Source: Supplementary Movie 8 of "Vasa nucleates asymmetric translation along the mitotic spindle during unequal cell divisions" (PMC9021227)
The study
The authors film and manipulate Vasa, an RNA helicase, in live Strongylocentrotus purpuratus embryos to test its part in local protein synthesis during early divisions.

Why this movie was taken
It is the control for a light-controlled experiment at the 8-16 cell stage, when vegetal cells divide unequally into large macromeres and small micromeres. The embryo was injected with TC-Vasa, Lifeact-ePDZ (binds actin) and Vasa-mCherry without the LOV domain, so blue light should not link Vasa-mCherry to actin. Blue light (488 nm) was given for about 0.5 s. Green is FlAsH-EDT2, a dye that fluoresces on binding the TC tag and is used to report TC-Vasa translation; Vasa-mCherry is called red in the description but appears magenta. Frames are maximum projections (about 90 slices, 0.44 µm apart), about 1 min apart. A 'Pre-activation' card opens the file; a clock is printed. Scale bar 10 µm. The blue and orange circles are not explained; they may be measurement regions.

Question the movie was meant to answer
In the control, where are the FlAsH and Vasa-mCherry signals during this division, and do they change over time?

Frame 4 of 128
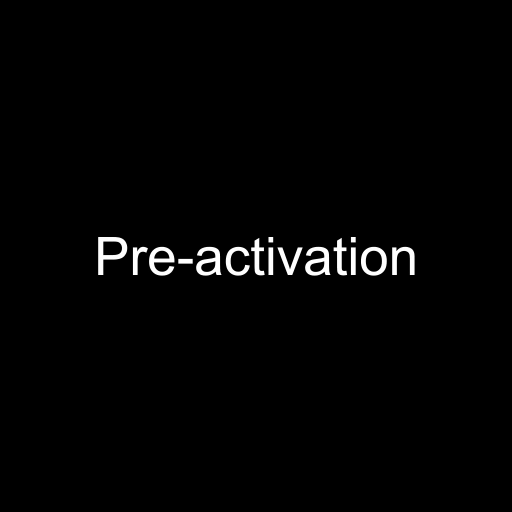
The embryo to be filmed is a sea urchin at the 8-16 cell stage, when its four vegetal blastomeres divide unequally into large macromeres and small micromeres. In other work on this species, the spindle in these cells sits close to the vegetal cortex, and Vasa, a DEAD-box RNA helicase, gathers on the spindle and becomes enriched in the micromeres, whose descendants include the germline precursors. Vasa is thought to promote translation of mRNAs where it accumulates, so its position could decide where new protein is made.

The experiment tests that idea by recruiting Vasa to actin with light. Normally a LOV domain, opened by blue light, would bind ePDZ, which Lifeact holds on actin filaments. Here Vasa-mCherry lacks LOV, so the 488 nm pulse should leave it free to follow its normal partners. FlAsH bound to TC-Vasa reports where tagged protein has accumulated, though translation, transport and retention could each contribute to that signal.

No embryo is visible yet: the frame is only the "Pre-activation" card, so it gives no evidence of cell-cycle stage or of either protein's location. The coming frames should supply the baseline before the light pulse, against which any later change must be judged.

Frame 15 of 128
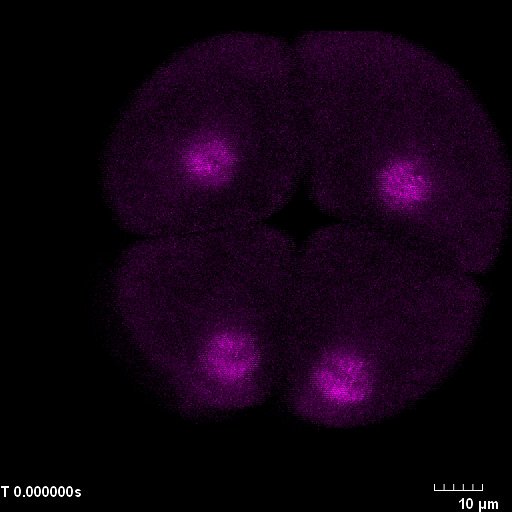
The embryo is in mitosis and seen from the side, with four blastomeres in view: each has gathered Vasa-mCherry into one compact region about 11-13 µm across, while a weaker pool fills the cytoplasm. Vasa is known to collect on the mitotic apparatus in these cells, so each patch is probably a spindle. In the lower two cells the patch lies only about 10 µm from the outer surface, against about 20 µm in the upper two. That offset marks them as probable vegetal blastomeres preparing an unequal division, because in this species their nuclei and spindles shift to the vegetal cortex (PMC6706577). A nucleus or perinuclear region before mitosis remains possible, because no poles or furrows can be made out.

Vasa-mCherry shows no narrow enrichment at the cortex or cell contacts, where actin would be expected to be dense. This is the baseline at the printed time zero: Vasa follows its internal partners.

FlAsH is not detectable, but this need not mean that TC-Vasa is absent. Exciting the dye probably requires the same blue light that activates LOV, so that channel may have been left off before the pulse.

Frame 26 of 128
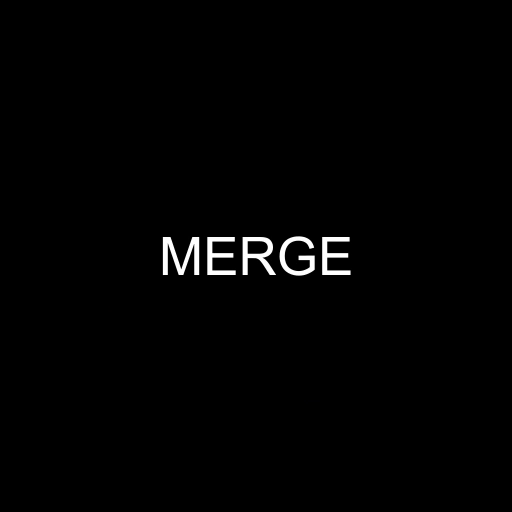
The embryo shows no biological change here: Vasa-mCherry holds the same internal patch in each blastomere while the printed clock stays at zero, so this is a single held time point and says nothing about whether Vasa is stable or moving.

The "MERGE" card probably introduces the two-channel sequence after the light pulse, in which FlAsH-labelled TC-Vasa can be compared with Vasa-mCherry. If the control works, Vasa-mCherry lacking LOV should stay with its internal partners rather than spread to the actin-rich cortex. If local translation follows Vasa, FlAsH should build up in the same place. Overlap alone would not prove synthesis there, because TC-Vasa made elsewhere could be drawn to the same structure. With no FlAsH baseline before the pulse, only its later rise or fall can be judged.

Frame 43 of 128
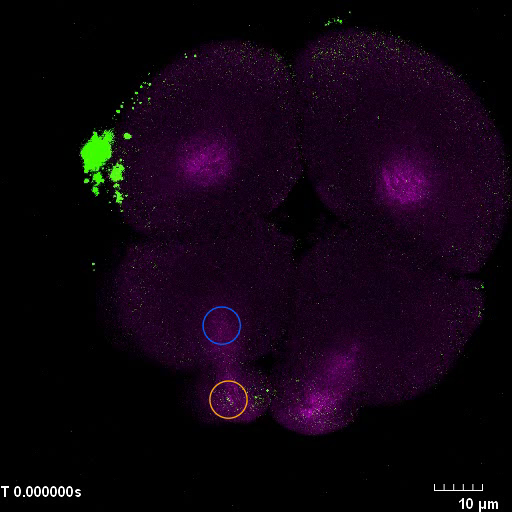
The two vegetal blastomeres in view are now dividing unequally, each pushing a small micromere out of a large macromere. One micromere is nearly pinched off, while its neighbour still bulges around an elongated band of Vasa-mCherry, probably a late-anaphase or telophase spindle. In that cell Vasa is about one and a half times brighter at the micromere end than toward the macromere, matching its known enrichment in the micromere lineage. The other two cells, probably animal blastomeres, keep compact patches, perhaps spindles seen end-on, so they lag behind the vegetal cells.

Vasa-mCherry forms no cortical rim, as expected without LOV. FlAsH appears as sparse specks in both forming micromeres, but also near the outer edges of the animal cells, so TC-Vasa enrichment is only suggestive. The intense clump beside the embryo is probably dye aggregate. The circles probably compare macromere and micromere sides. The clock reads zero again, so elapsed time since the baseline is unknown.

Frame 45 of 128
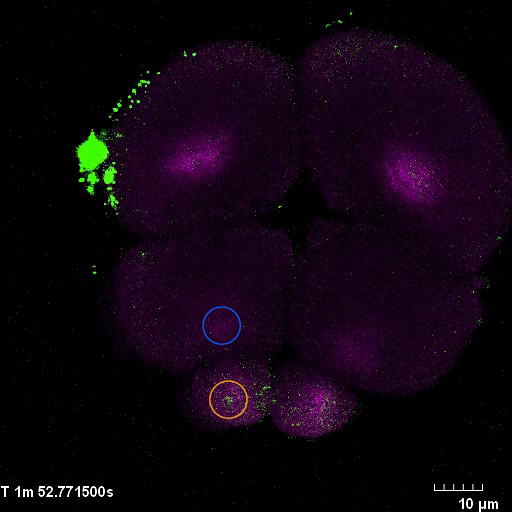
The vegetal cells are completing their unequal division, and Vasa-mCherry is separating into unequal pools. In the later-dividing cell, the spindle band persists at 38 s, then by 1 min 53 s it has split into a bright patch in the rounded micromere and a faint, diffuse one in the macromere. The link in the neighbouring pair has also faded. Probably Vasa leaves the midzone and macromere aster as the spindle disassembles but is better retained on the micromere side, although selective degradation could contribute.

The animal cells lag behind: their Vasa patches stay compact at 38 s, about 10 µm long, then lengthen to about 12 µm and narrow, most clearly in one cell, along lines oblique to the animal-vegetal axis. This suggests anaphase elongation toward an equal division, though spindle rotation could look similar. No furrow is visible.

FlAsH roughly doubles in both micromeres and also thickens faintly over both animal spindles, several-fold above the cytoplasm around them. TC-Vasa therefore appears to be accumulating where Vasa gathers, but delivery from elsewhere remains possible. Vasa still forms no cortical rim.

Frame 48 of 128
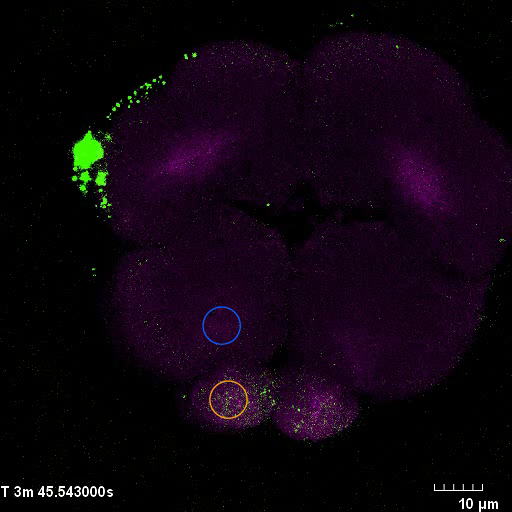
The animal blastomeres are entering late anaphase: their Vasa-mCherry bands lengthen to about 15 µm and narrow as the spindle poles probably separate. By 3 min 46 s the outer surface of both cells has moved inward by 2-3 µm near the band's midpoint, while the left cell's flank bulges, and the cleft facing the embryo's centre has widened. Actomyosin furrows are probably starting to ingress across the two oblique spindles. This supports elongation over rotation.

Vasa dims as the bands stretch, perhaps because it is released or diluted as the spindle reorganizes. The residual macromere patch is also nearly gone, while both micromeres keep Vasa, now more diffuse in their cytoplasm.

FlAsH specks increase in the left micromere and hold steady in the right one. Those over the animal spindles thin to a half or a third of their peak, though they stay denser than in the surrounding cytoplasm, so any TC-Vasa build-up there is brief. Micromere enrichment fits local synthesis or preferential retention. Vasa still forms no cortical rim, even where furrows are forming.

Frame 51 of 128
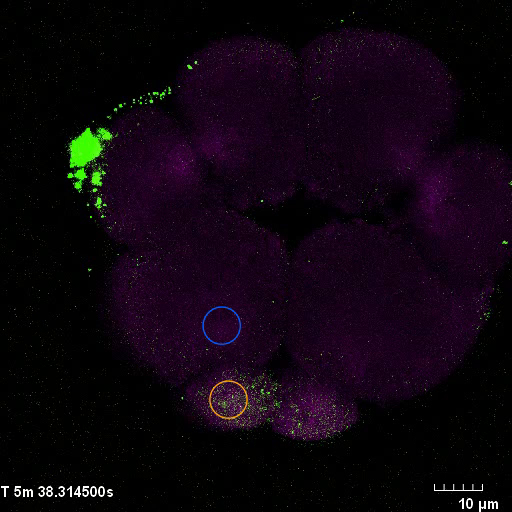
The animal blastomeres are now cleaving into mesomeres, and each furrow divides the Vasa-mCherry band between two daughters. The bands are still continuous at 4 min 23 s while the outer notches deepen; by 5 min 38 s, clefts reach in from both the outer and inner sides, and paired patches flank each division plane. This confirms anaphase rather than rotation. Both patches lie close to the furrow, within the former band's span, so Vasa probably remains on spindle-midzone remnants that the furrow separates, rather than moving to the poles; reforming nuclei are a less likely alternative.

The left pair shares Vasa fairly evenly, whereas the right pair's outer daughter looks brighter. Its cytoplasm is brighter too, so viewing depth or cell orientation probably accounts for part of this. Vasa in the micromeres is becoming diffuse, and their macromeres retain almost none.

FlAsH specks grow denser mainly in the left micromere. Over the divided mesomere patches only a faint excess remains, falling rather than building. TC-Vasa therefore does not simply follow the amount of Vasa, though local synthesis and retention remain unresolved. Vasa still forms no cortical rim.

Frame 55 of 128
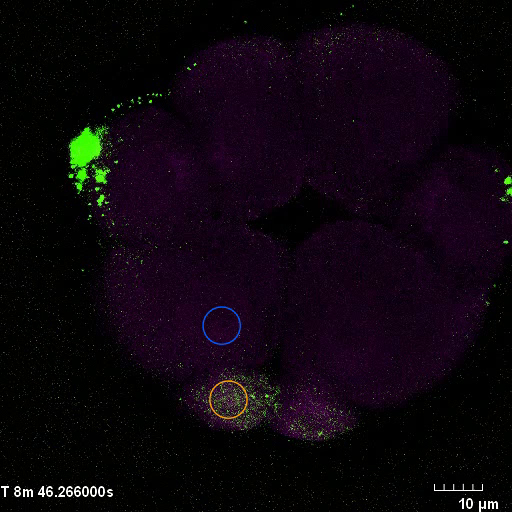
The mesomeres are finishing cytokinesis and losing their concentrated Vasa-mCherry. The paired patches are still distinct at 6 min 16 s, fade sharply by 7 min 31 s, and are barely visible at 8 min 46 s, with the outer daughters keeping a little longest. They fade in place beside the new boundary, which fits release from disassembling spindle remnants better than import into reforming nuclei. Degradation could also contribute. Bleaching probably adds to the general dimming, but the micromeres remain the clearest Vasa-rich cells, although they dim too.

The cleft between the animal and vegetal cells narrows, especially on the right, probably as blastomeres relax and press together after division.

FlAsH specks become finer and denser in the left micromere while its Vasa stays diffuse, so TC-Vasa enrichment outlasts the spindle there. Scattered specks also rise slightly elsewhere, so part of the increase may be noise, and retention remains as plausible as synthesis. Vasa still forms no cortical rim.

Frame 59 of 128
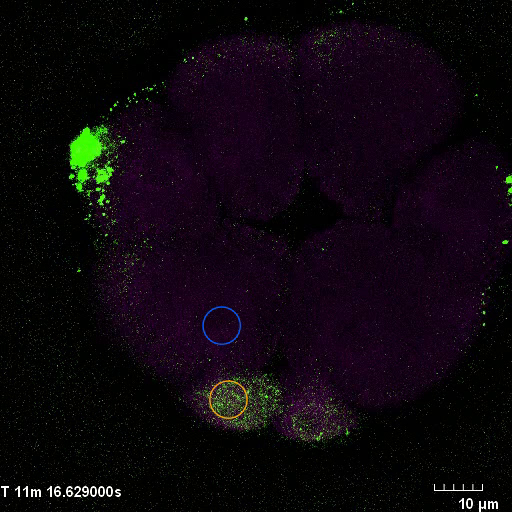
The embryo has entered the interphase-like lull after division. The mesomeres lose their last concentrated Vasa-mCherry, which is still traceable beside the new boundaries at 9 min 24 s, barely visible at 10 min 1 s and gone by 11 min 17 s. This fits completed disassembly of the spindle remnants, with Vasa dispersing into the cytoplasm, although degradation and bleaching could add to the loss. The micromeres keep the strongest Vasa, now diffuse.

FlAsH becomes denser in both micromeres, clearly including the right one, which had lagged. TC-Vasa therefore probably continues to accumulate or persist in this lineage without a Vasa-rich spindle. However, most of the rise comes in one step after 10 min 1 s, when specks also increase around the dye clump, at outer cell edges and in the background, so some of it is probably a detection change. The macromere interior stays low, so the micromere bias is firmer than the rate of increase. Vasa still forms no cortical rim.

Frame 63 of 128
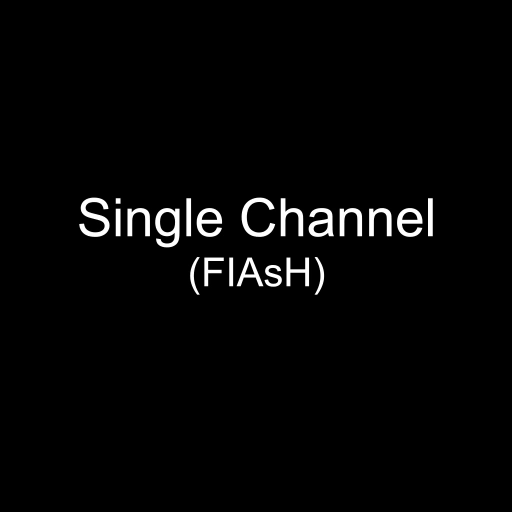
The embryo is out of view behind the "Single Channel (FlAsH)" card, so this interval adds no evidence about Vasa or the cell cycle. The last observed state stands: mesomeres without concentrated Vasa-mCherry, and micromeres holding diffuse Vasa with FlAsH-labelled TC-Vasa.

The next sequence will probably replay the same division with FlAsH alone, so it would be a second view of one embryo rather than independent support. Without the Vasa-mCherry overlay, it should show more clearly whether TC-Vasa builds up gradually in the micromeres as they form, as continued synthesis or delivery would predict, or rises mainly in the late step that also lifted the background, which would point to detection. The macromere interior and the space outside the embryo are the useful comparisons. FlAsH alone still cannot separate local translation from retention of TC-Vasa made elsewhere.

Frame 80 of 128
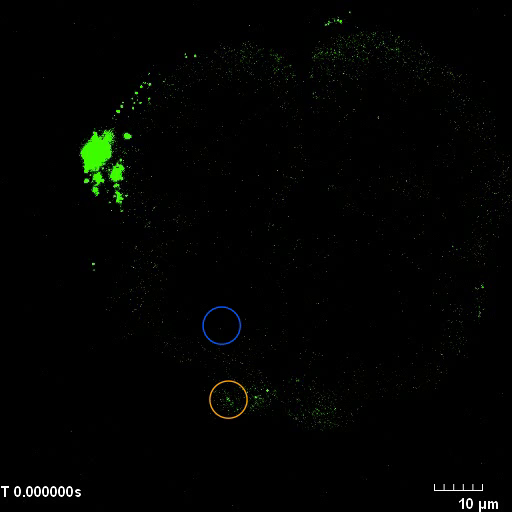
At time zero, the embryo already holds a little more FlAsH-labelled TC-Vasa in both forming micromeres than in the macromere interiors, where the upper circle is almost empty. This is the same division replayed without Vasa-mCherry. The micromere bias therefore exists while these cells are still separating, so it probably began around or before the unequal division, through local synthesis or selective retention at the vegetal pole. The two micromeres start almost level, with the right one only slightly sparser, so its lag in the merged sequence was mainly a slower later rise, not an initial lack of signal.

FlAsH also marks the compact Vasa patches of the animal blastomeres, but only faintly, about three times the nearly empty cytoplasm around them; its specks there are denser near the cells' outer surfaces. TC-Vasa may be sparse on those spindles, and the outer band may reflect unbound dye or easier detection near the surface. The animal caps match the micromeres in speck density, so the starting enrichment is weak, and its growth over time is the more informative test.

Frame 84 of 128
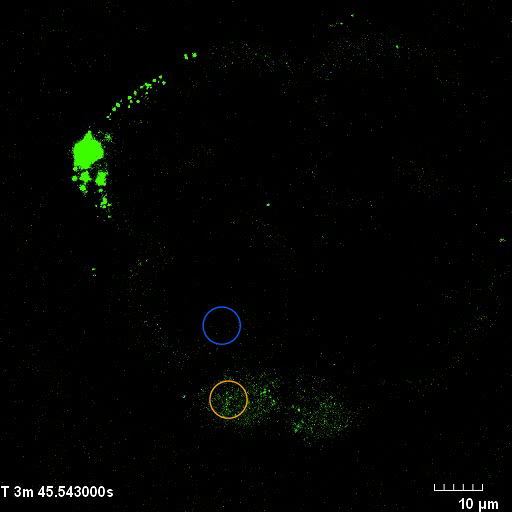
The two micromeres gain FlAsH-labelled TC-Vasa as they finish forming: specks roughly double by 1 min 53 s, then continue to build mainly in the left micromere while the right one levels off. The macromere interior stays almost empty, apart from a faint excess where spindle-bound Vasa remains. Over the same time the animal caps lose about half of their specks, so a general gain in detection cannot explain the micromere rise. Bleaching or changes in cell shape could account for the animal loss. This early rise shows that accumulation does not depend only on the late step. Local synthesis is plausible, but delivery through a remaining macromere connection, retention, or further dye binding could contribute.

FlAsH over both animal spindles rises about threefold from its faint start, is clearest around 1 min 53 s, and falls to a third or a half of that by 3 min 46 s. Simple mCherry bleed-through is unlikely, because Vasa on these spindles stayed almost constant while FlAsH tripled. TC-Vasa probably associates only briefly with these anaphase spindles, whereas the micromeres keep it.

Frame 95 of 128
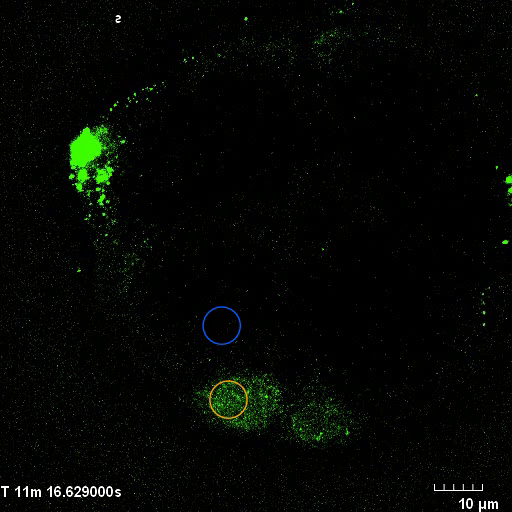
The left micromere keeps building up FlAsH-labelled TC-Vasa after its division is over, while the right one holds level until the last step. In the left cell, coarse sparse specks become a dense, fine filling of the cytoplasm, already thicker by 7 min 31 s and densest at 11 min 17 s, about two and a half times its level at 3 min 46 s. The last step supplies only part of that gain, but nearly all of the right micromere's rise in this interval. Since concentrated Vasa had already left the spindle, continued synthesis from mRNAs dispersed in the micromere cytoplasm is plausible, but slow dye binding to existing TC-Vasa would look similar.

The macromere circle stays almost empty. A haze of specks outside the embryo rises steadily and ends brighter than the macromere interior, so it is probably free dye in the bath; the left micromere remains about nine times brighter than that haze. Specks also rise along the outer cell edges in the last step, so detection or free dye probably contributes to that late rise, but the micromere-macromere difference persists. The faint patches over the animal spindles disappear as those cells divide, supporting a brief association there.

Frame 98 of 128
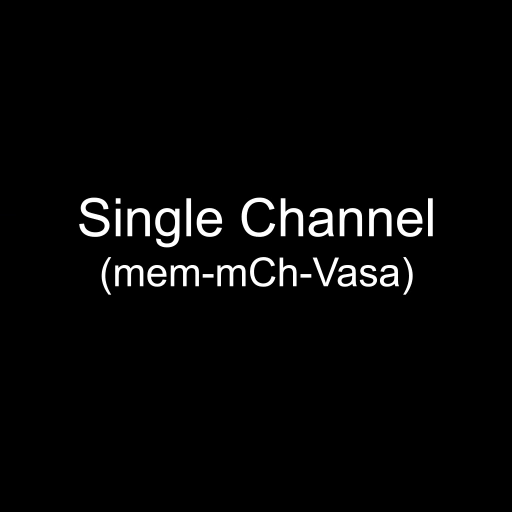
The embryo is hidden behind the title card for the Vasa-mCherry channel, so this interval adds no evidence about Vasa or TC-Vasa. The last observed state stands: division is over, and FlAsH-labelled TC-Vasa remains enriched in the micromeres, with the macromere circle almost empty.

The card names the protein "mem-mCh-Vasa". If "mem" means membrane-targeted, Vasa should outline the cell surface. The merged sequence instead showed Vasa on internal, spindle-like structures and then diffuse in the cytoplasm, without a cortical rim, which fits the described LOV-free control better. The name is probably carried over from the paired membrane-recruitment experiment, though that is a guess.

The next sequence will probably replay the same division. Without FlAsH, it can test whether any weak Vasa lies at the cortex or furrows, and whether micromeres truly keep more Vasa as the spindles disassemble. It will not be independent confirmation.

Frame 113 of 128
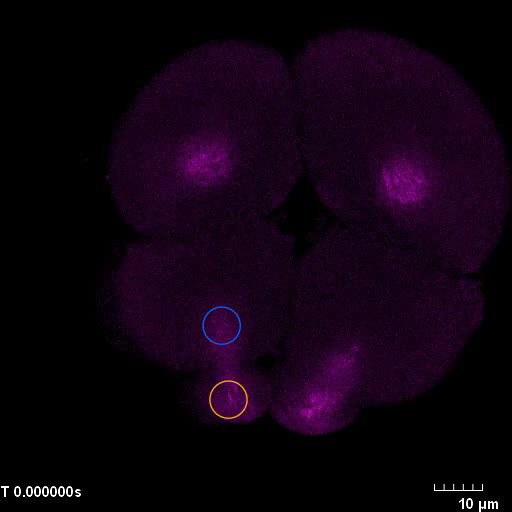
The dividing vegetal cells already distribute Vasa-mCherry unequally at time zero, most clearly in the later cell, before its micromere has separated. There Vasa spans the probable spindle but is about one and a half times brighter at the micromere end, and it tapers to a faint tip in the macromere. In the more advanced cell, a weak Vasa bridge still runs through the neck to a short streak in the micromere, and the macromere keeps a patch of its own. Micromere enrichment therefore begins on the spindle itself, as other work on this species reports (PMC6706577), probably through preferential binding near the vegetal pole, and is not only a product of later loss from the macromere.

The macromere circle lies on that patch: its Vasa is more than twice that of the surrounding cytoplasm and about four fifths of the level in the micromere circle, though FlAsH was nearly absent there at this time. The early FlAsH difference therefore cannot be explained by Vasa-mCherry level alone. The animal cells keep compact patches. Even without FlAsH, no cell surface is outlined, which argues against membrane targeting despite the "mem" label. This is the same embryo replayed.

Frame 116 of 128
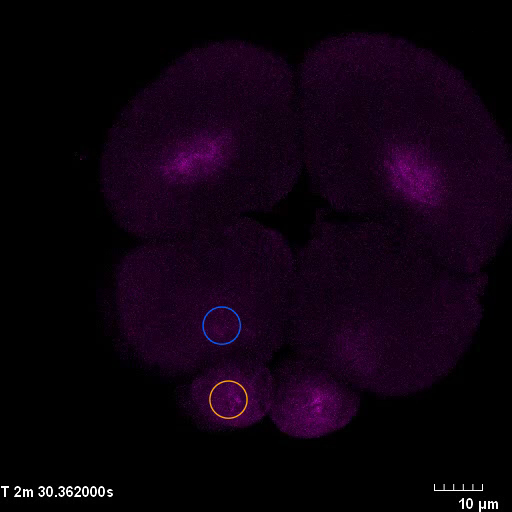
The later vegetal cell finishes separating and divides its spindle-bound Vasa-mCherry unequally. The tapered band still crosses the neck at 38 s, but by 1 min 53 s a Vasa-poor gap separates a bright, streaky core in the micromere from a broad, faint patch in the macromere. That macromere patch loses its pointed tip, rounds out and fades in place, which suggests release from disassembling microtubules rather than transport into the micromere. The other pair loses its weak bridge over the same time, and its micromere Vasa becomes more evenly cytoplasmic.

The animal spindles stay bright until about 2 min, so uniform bleaching cannot explain the macromere loss. Neither micromere brightens strongly in return, so inherited Vasa and better retention probably account for most of the difference.

The animal bands lengthen from about 10 to 13 µm, the left one narrowing first, while the cells' outer surfaces above them have barely moved by 2 min 30 s. Spindle elongation is therefore under way before any clear furrow. Vasa outlines neither old nor new cell boundaries.

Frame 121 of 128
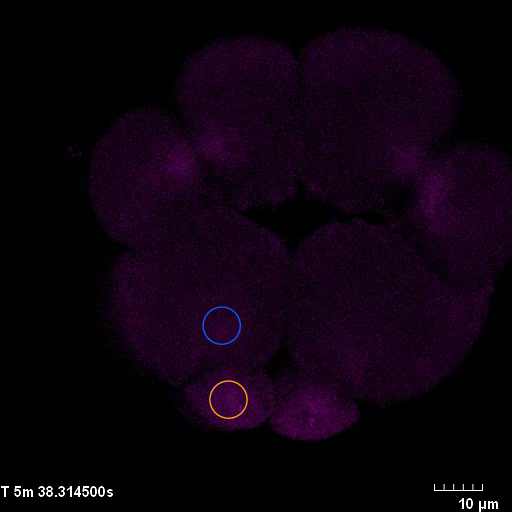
The animal blastomeres cut their spindle-bound Vasa-mCherry in two as they cleave into mesomeres. Their bands lengthen to about 16 µm and dim between 2 min 30 s and 4 min 23 s while the outer notches deepen slowly. By 5 min 38 s, clefts from both sides have almost met and the bands have become paired patches, so most ingression occurs within about 75 s. Actomyosin constriction probably drives it, although Lifeact is not visible here. The patches hug the division plane, again favouring Vasa on midzone remnants.

In the right pair, the band already tapers toward the inner daughter at 4 min 23 s, and the outer daughter then holds the brighter patch. Its cytoplasm is also about a third brighter than the inner daughter's, and allowing for that leaves only a small difference between the patches, so spindle tilt or depth may explain the bias.

The mesomere surfaces facing the central cavity become scalloped as furrowing proceeds, then partly smooth, perhaps through cortical tension or blebbing. The right micromere's streaky Vasa core loosens into its cytoplasm, and a darker spot opens within it by 5 min 38 s, while its macromere patch nearly vanishes. Vasa marks no furrow cortex.

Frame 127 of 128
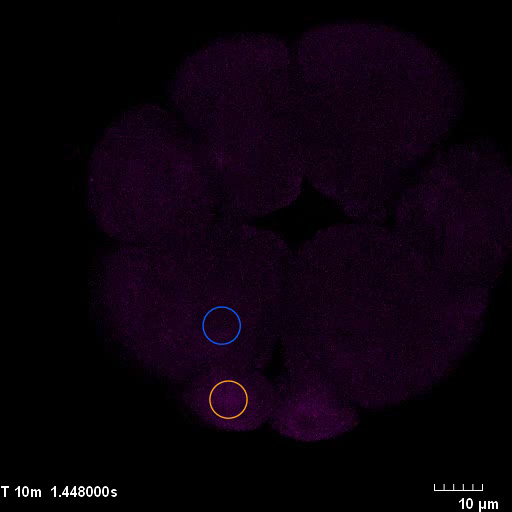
The mesomeres release their concentrated Vasa-mCherry as they leave mitosis. The paired patches are still clear at 6 min 16 s, drop sharply by 7 min 31 s, and are nearly lost by 10 min. The right inner patch goes first, while its outer sister, among the brightest at the start, lasts longer. No bright, nucleus-like disc replaces the patches, so dispersal from disassembling spindle remnants remains more likely than nuclear import; degradation and bleaching may add to the loss.

The micromeres dim too but stay the richest in Vasa. In the right one, diffuse Vasa now surrounds a darker centre, perhaps a reforming nucleus or the centrosome region. Because FlAsH rose in the left micromere while its Vasa fell, TC-Vasa accumulation does not require increasing or spindle-bound Vasa-mCherry.

The mesomeres' inner surfaces smooth around the central cavity, the probable early blastocoel, as cortical tension and adhesion probably settle. Vasa-mCherry never forms a cortical rim, as expected without LOV, so this control retains Vasa's normal internal and micromere-biased distribution.

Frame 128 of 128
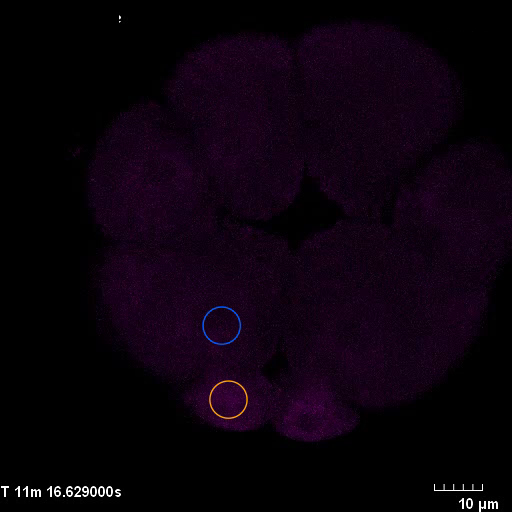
The blastomeres are settling into interphase, and Vasa-mCherry now appears to be partly excluded from reforming nuclei. In the right micromere, the darker centre has become a clearer oval, about 30% below the Vasa that rings it, so a nucleus is now likelier than the centrosome region. The left outer mesomere shows a weaker dark area, about 20% below its halo and well outside the variation of plain cytoplasm, which is probably the same process. Exclusion from nuclei would further argue against nuclear import as the fate of the spindle-bound pool. The last trace beside the left mesomeres' new boundary has also dispersed.

Both micromeres still hold more Vasa than their macromeres. Across this control, Vasa therefore moves from spindles to cytoplasm but keeps its micromere bias without a cortical rim, and FlAsH builds up in the same lineage. That fits local TC-Vasa synthesis, but retention or slow dye binding remains possible, and one embryo cannot show that Vasa causes it.

